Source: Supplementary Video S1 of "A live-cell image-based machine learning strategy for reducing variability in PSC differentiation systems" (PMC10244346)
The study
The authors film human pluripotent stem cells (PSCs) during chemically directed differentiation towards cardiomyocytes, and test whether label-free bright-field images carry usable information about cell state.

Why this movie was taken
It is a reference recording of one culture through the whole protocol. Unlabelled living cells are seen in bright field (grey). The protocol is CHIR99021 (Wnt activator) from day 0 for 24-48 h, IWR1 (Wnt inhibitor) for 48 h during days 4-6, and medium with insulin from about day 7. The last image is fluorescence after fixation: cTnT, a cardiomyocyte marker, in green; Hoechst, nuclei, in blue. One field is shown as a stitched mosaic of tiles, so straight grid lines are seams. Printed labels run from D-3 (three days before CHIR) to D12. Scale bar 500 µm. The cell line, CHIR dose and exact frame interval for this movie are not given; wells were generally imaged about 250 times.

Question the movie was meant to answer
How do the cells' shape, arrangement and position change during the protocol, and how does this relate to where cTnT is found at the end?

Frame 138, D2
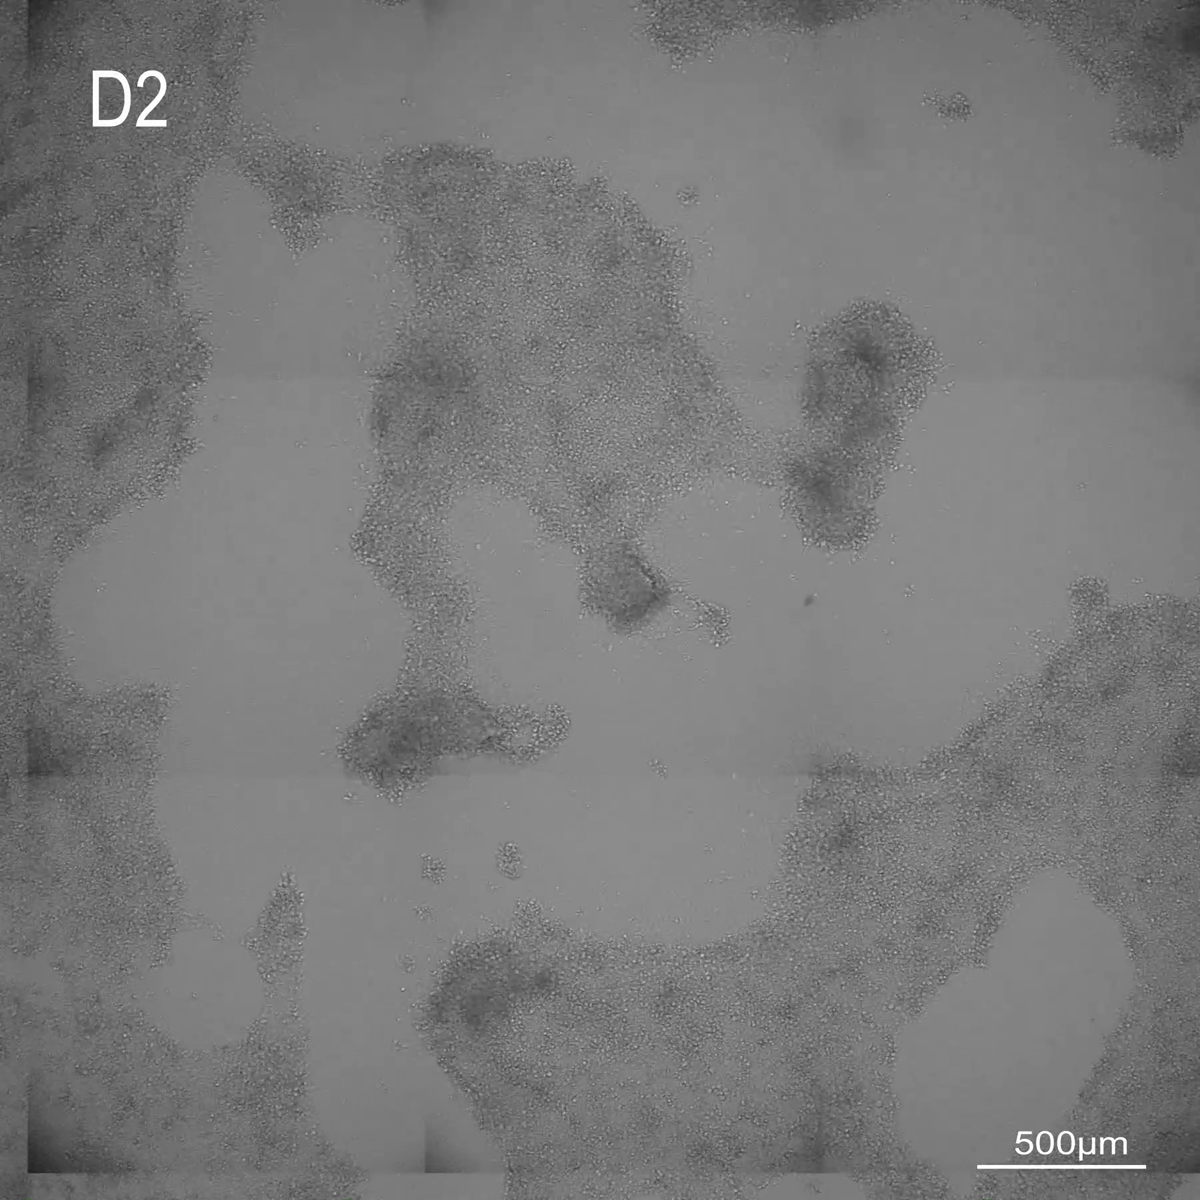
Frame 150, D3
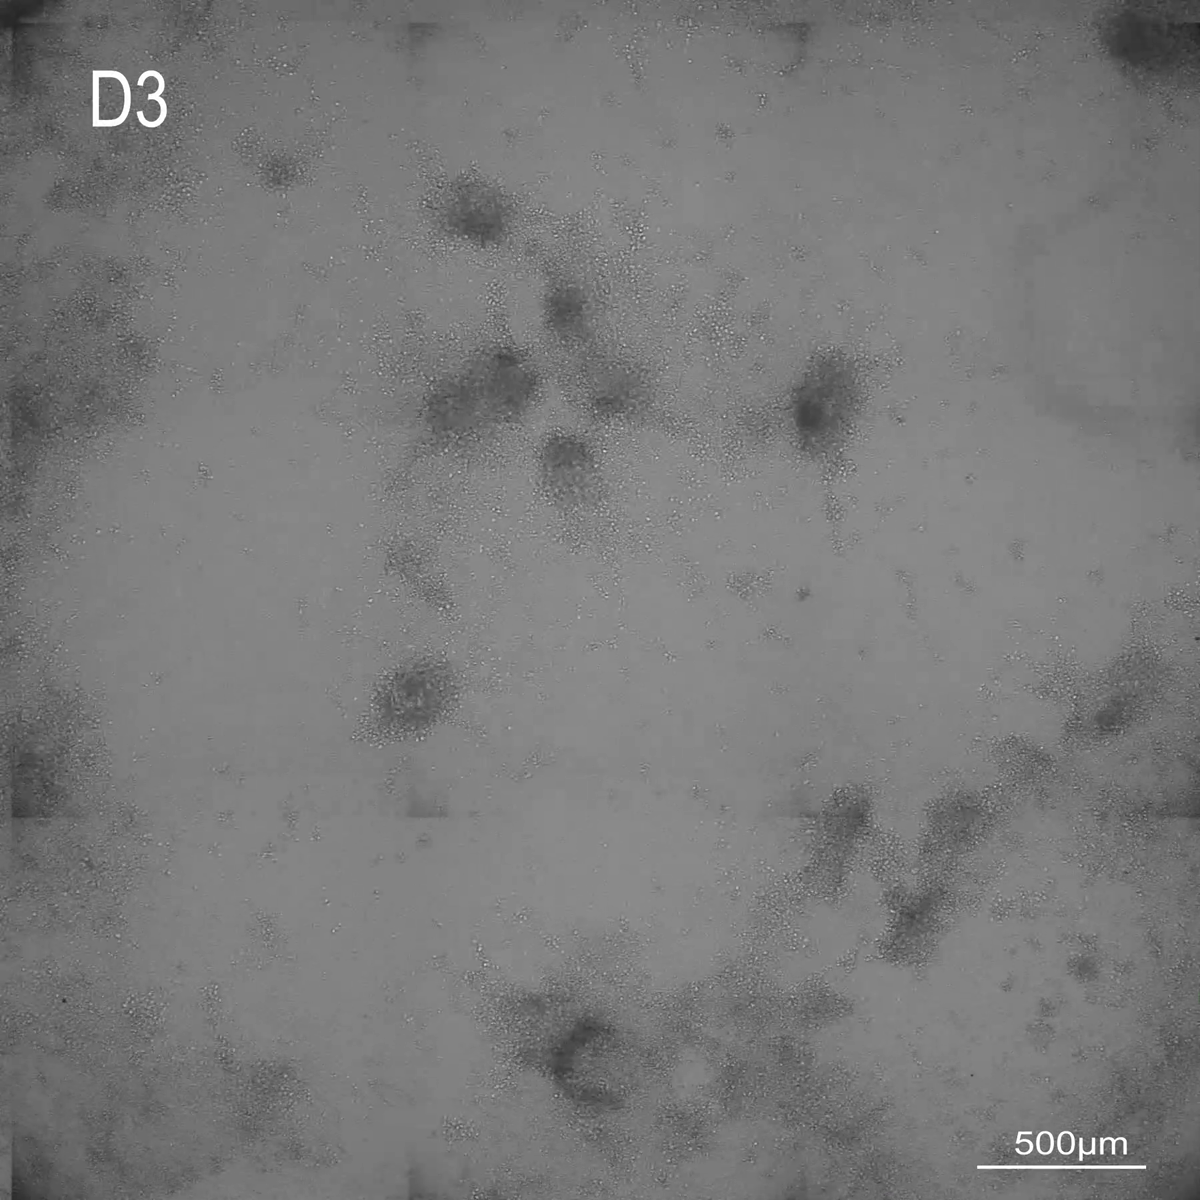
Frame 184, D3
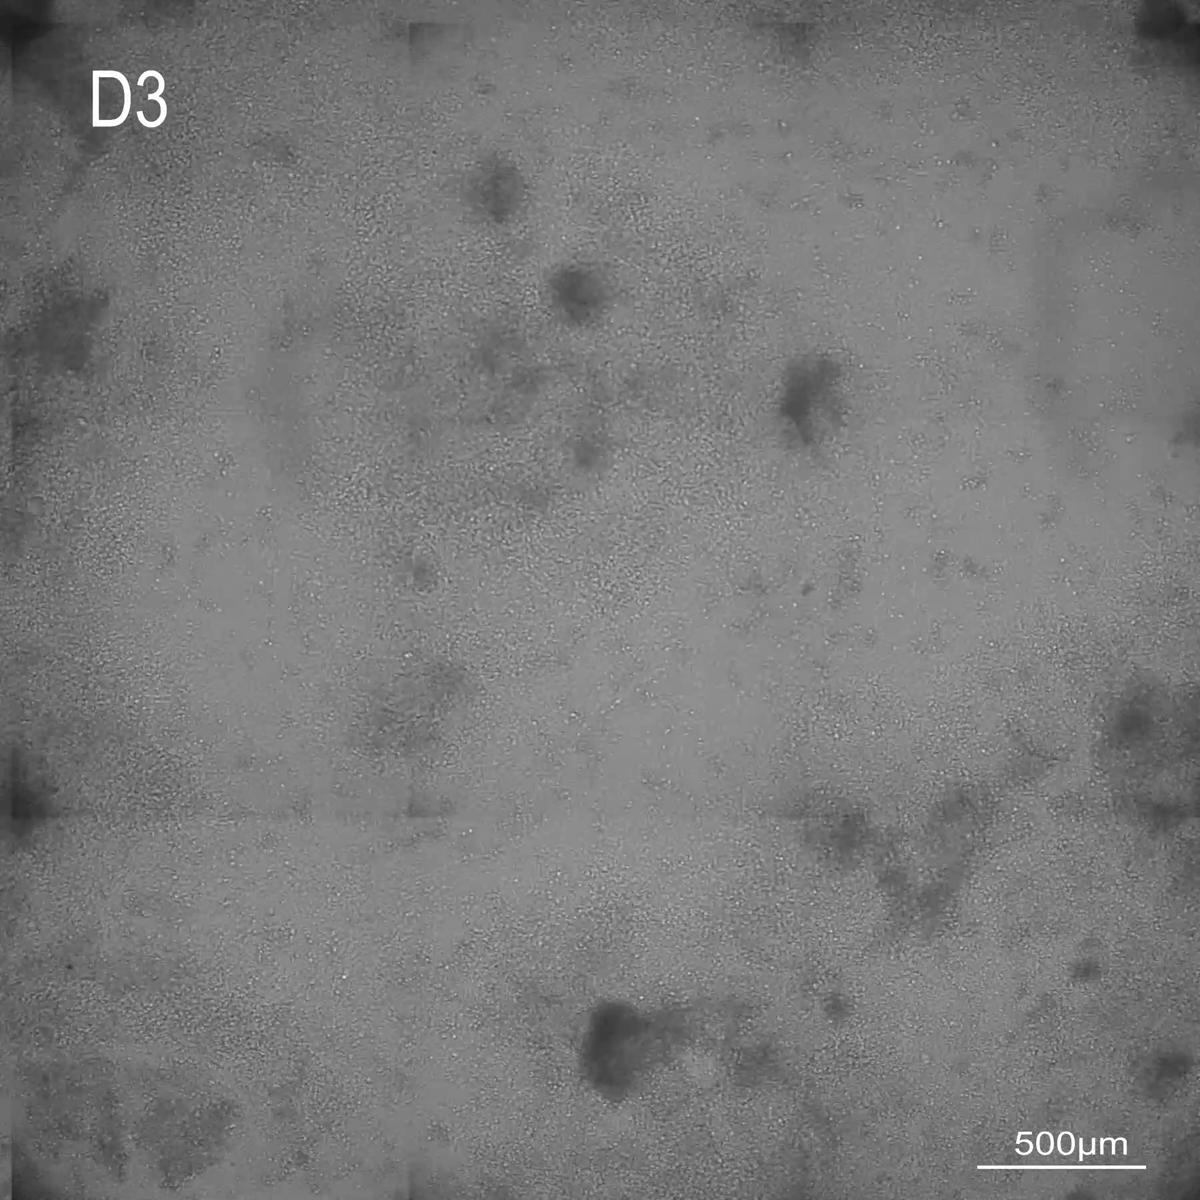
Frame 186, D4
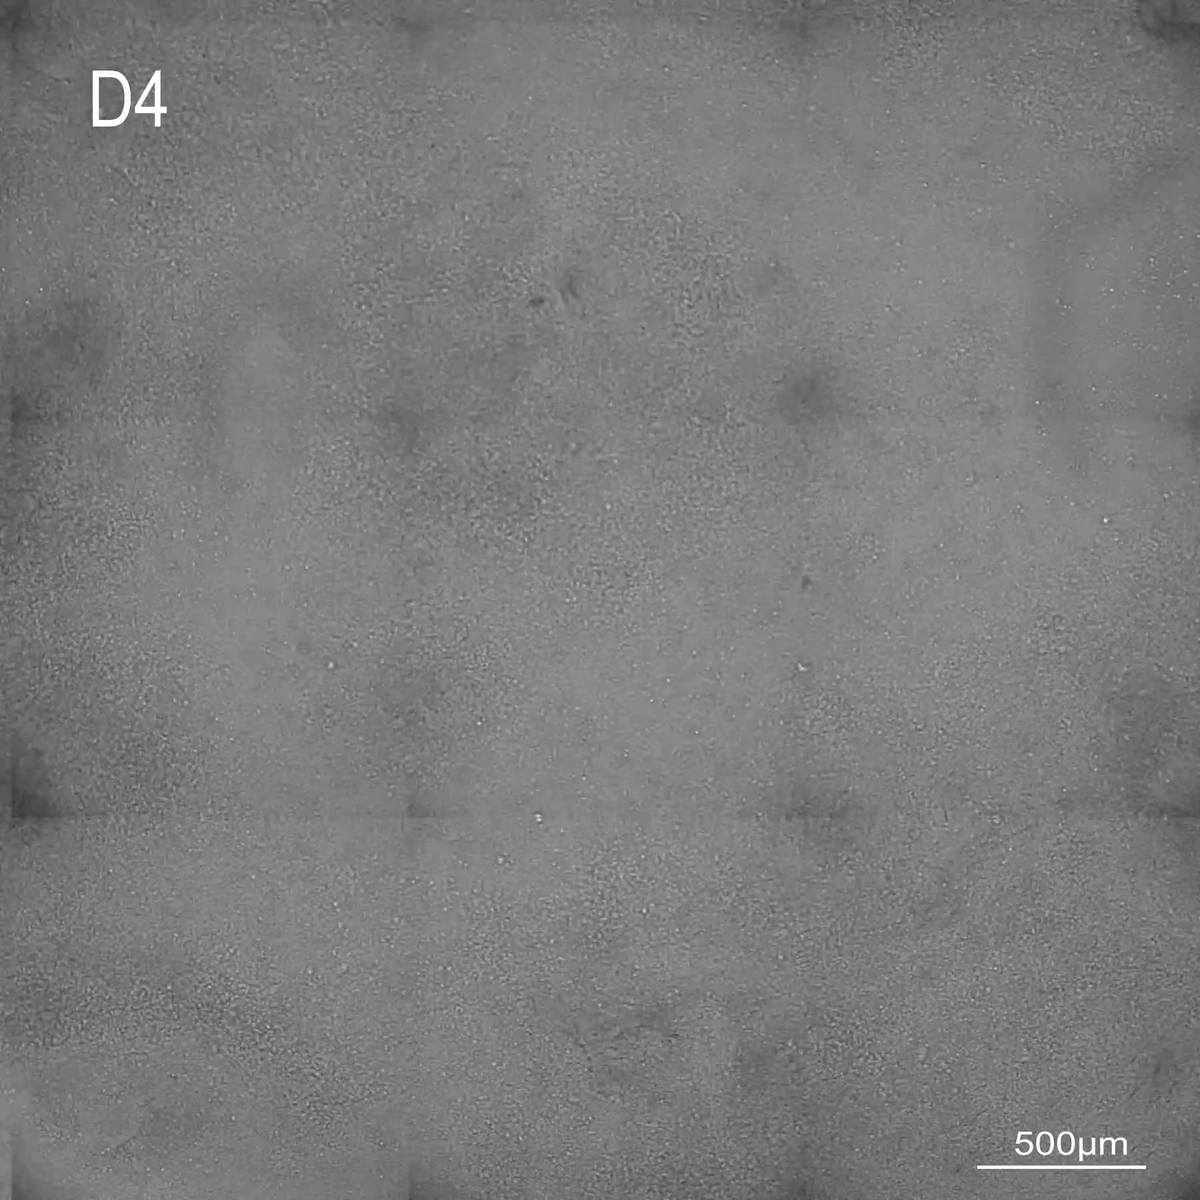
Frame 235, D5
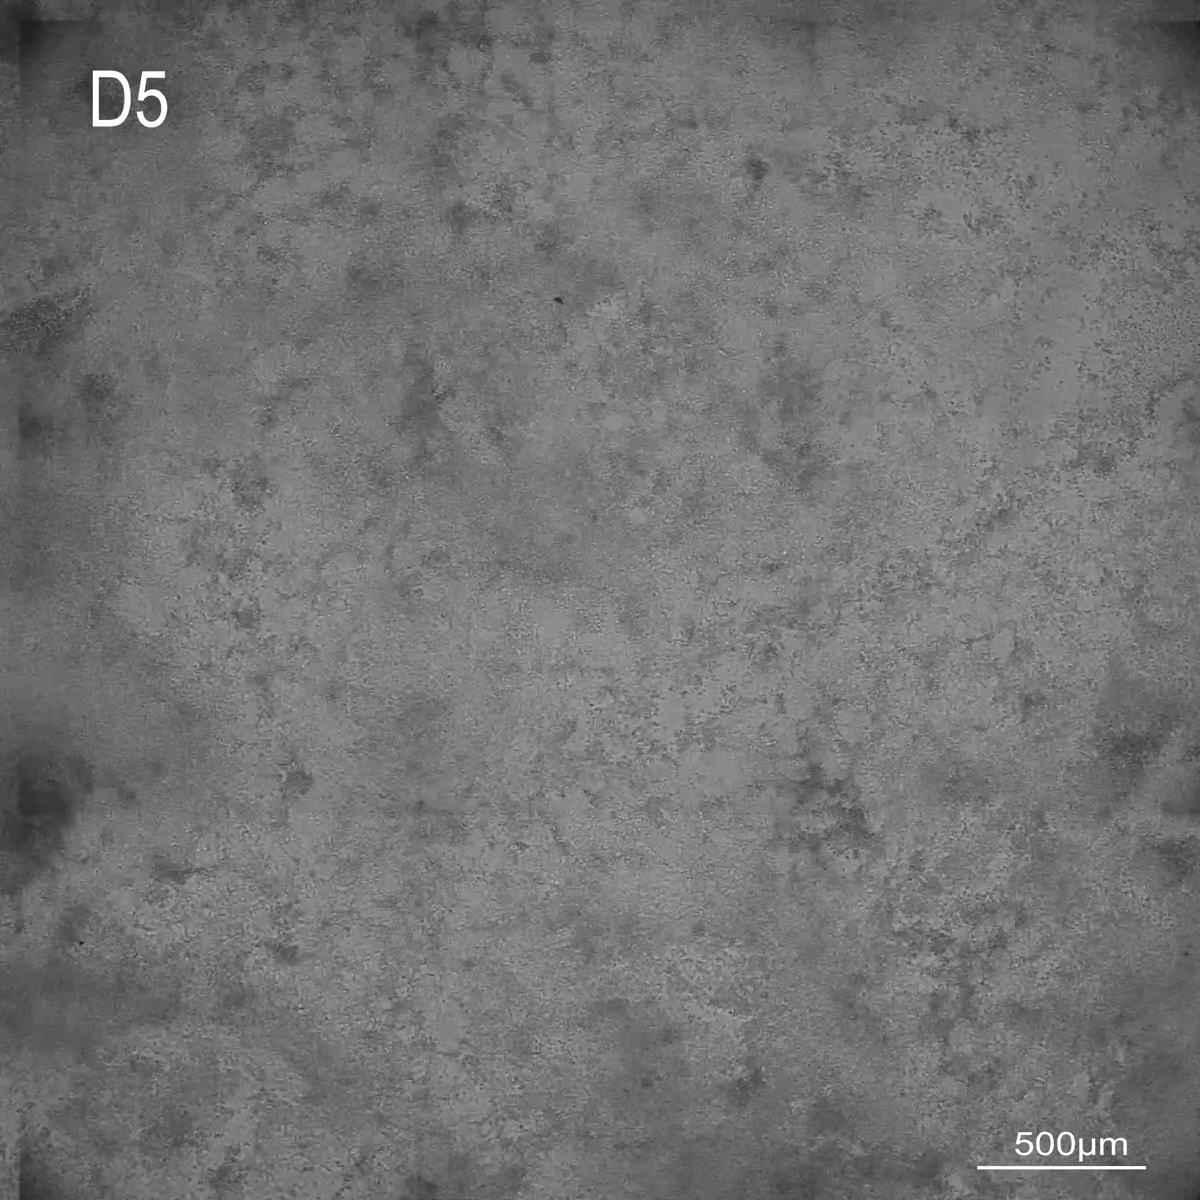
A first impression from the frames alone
Gaps seem to be populated throughout rather than by an advancing front, so resettled cells may contribute. Seen: the gaps look smooth at D2. During D2 small rounded cells scatter over the whole field, gaps included, and most disappear by the next image. By early D3 isolated cells dot the gaps, and later in D3 fine granular texture covers gaps hundreds of µm wide. In the sampled frames I cannot see a clear dense front sweeping inward from sheet edges. Established: CHIR-induced mesoderm can become motile. Inference: besides crawling, some cells may have detached, drifted and reattached. Handling would then redistribute mesoderm and could seed the ground later rich in cTnT. Fast individual migration, or flat cells already present but invisible, could look the same.

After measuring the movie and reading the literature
Gaps refill from edges; few clumps resettle
When stem cells turning into heart tissue re-cover bare ground in the dish, the dense cover in this field spreads in from the sheet edges, but about ten small clumps scattered around a day-2 handling step stayed put in the bare areas for at least one more image, with no proof that they lived or became heart cells.

By the second day of Wnt activation the sheets have drawn together and left bare gaps. The first reader saw cells scatter over the gaps, vanish, and later saw the gaps filled without an obvious front, and suggested resettling. What this movie cannot give comes first: no nuclei were tracked and nothing marks live or cardiac cells, so origin, survival and fate are untested.

The scatter is real. Gaps are nearly empty at frame 138 (each image is held for two frames). At 140 rounded cells lie across them at about 190-295 spots/mm2 with little dependence on distance from the sheet edge. One image later 460 spots have become 32, and only 4% keep their place.

The missing front is not confirmed in this field. Re-appearance is graded: at 150 the densities at increasing distance are 255, 100, 56, 43 and 8 per mm2. Late on D3 a dense zone closes in from both sides of the left gap, and from 160 to 184 the half-density line moves, noisily, from about 90 to about 150 µm. Two results speak for the first reader. A sparse component appears throughout the gaps at 156-160, partly cells that were hard to see before. And in Video S3, at coarse resolution, dark clumps multiply most in the deepest part of the gaps, 19.6 to 65.5/mm2.

Did anything resettle? Thirty-five objects are new at 142. Twenty-two lie where 140 has one, 11 are in place at 140, 142 and 144, five through 148 and three through 150; persistence is far above chance to 148 and not significant from 150. Isolated cells leave no lasting trace. Only 1 of 20 objects from 138 is still in place at 142, so some of the new clumps may be old ones nudged by handling, or debris. A few clumps therefore probably landed and stayed; a large contribution is not shown.

The source paper states that cells migrate from colony edges and fill the cell-free area by about 72 h, citing Videos S1 and S3; I found no mention of resettling. CHIR-treated cells are known to loosen and migrate randomly, deliberately reseeded mesoderm still makes cardiomyocytes, and shed cells of other lines reattach. What is left as new is small: a few clumps, in one field, that stay in bare ground after a handling step.

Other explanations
A. Only edge migration. For: gradient, inward zone, the paper's account. Against: 11 of 35 clumps 115-317 µm from the old edge, absent at 138 and stationary from 140 to 144. About 30%.
B. Flat cells already present but invisible. For: compression erases weak texture; frame-160 positions are weakly textured earlier. Against: clump positions have no texture at 136/138 (0%). About 50% as a contribution at 156-160; unlikely for the clumps.
C. Single floating cells settled, flattened and moved off. For: would be invisible here; S3 fills throughout. Against: no trace at isolated positions at 144-154; in S1 the later pattern is graded. About 20% as a major source.
D. The clumps are dead debris that stuck. For: only 5 of 35 can be followed to 148 and 3 to 150, and persistence after 150 is at chance. Against: some have more cells around them later (by eye). About 45% for most clumps.
E. Small clumps already in the gaps were only nudged, not shed from sheets. For: 20 objects at 138, 1 in place at 142. About 30% for some; still a handling effect.
F. Focus and compression. Differ between 138, 142 and 158, so the distance profiles are compared within images; the position tests use shifted-position nulls.

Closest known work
PMC10244346 (source, passages read): same movie; filling by migration from the periphery. Left over: the stationary new clumps after the D2 step.
PMC6130871 (passages opened), nearest for isolated cells: activin/CHIR-treated hiPSCs dissociate, undergo EMT and migrate randomly. Its 'detachment' is loss of cell-cell contact.
PMC12124670 (passages opened), nearest for resettling: EOMES+ day-2 mesoderm lifted by enzyme and reseeded still forms cTnT+ cardiomyocytes with 10-20% higher purity. Differs: deliberate, not spontaneous.
PMC8124513 (passages opened): floating cells shed by cancer lines are viable and reattach; same kind of process, other cells.
PMC5989659 (passages opened): CHIR causes dose-dependent death, a source of rounded shed cells.
Left as new: only that a few clumps, in one field, appear and stay in bare ground after a handling step in this protocol.

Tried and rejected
Patch cross-correlation: dominated by fixed background and compression pattern (0.8-0.97 in nearly empty gap). Pooled frame-140 spots gave strong persistence (z 5.6), but clumps carry it, not single cells. My first count of 'a dozen to two dozen' settled clumps was too generous: the full chain is 11 of 35, falling to 5 and 3. I first called S3 too coarse; clump counts show a throughout pattern there, although mean brightness stays graded. The half-density advance after 184 was dropped because sheet counts fall. The 390-510 µm bin is too small. Linking clumps to D12 cTnT was not attempted: the plate shifts and the tissue remodels after D7.

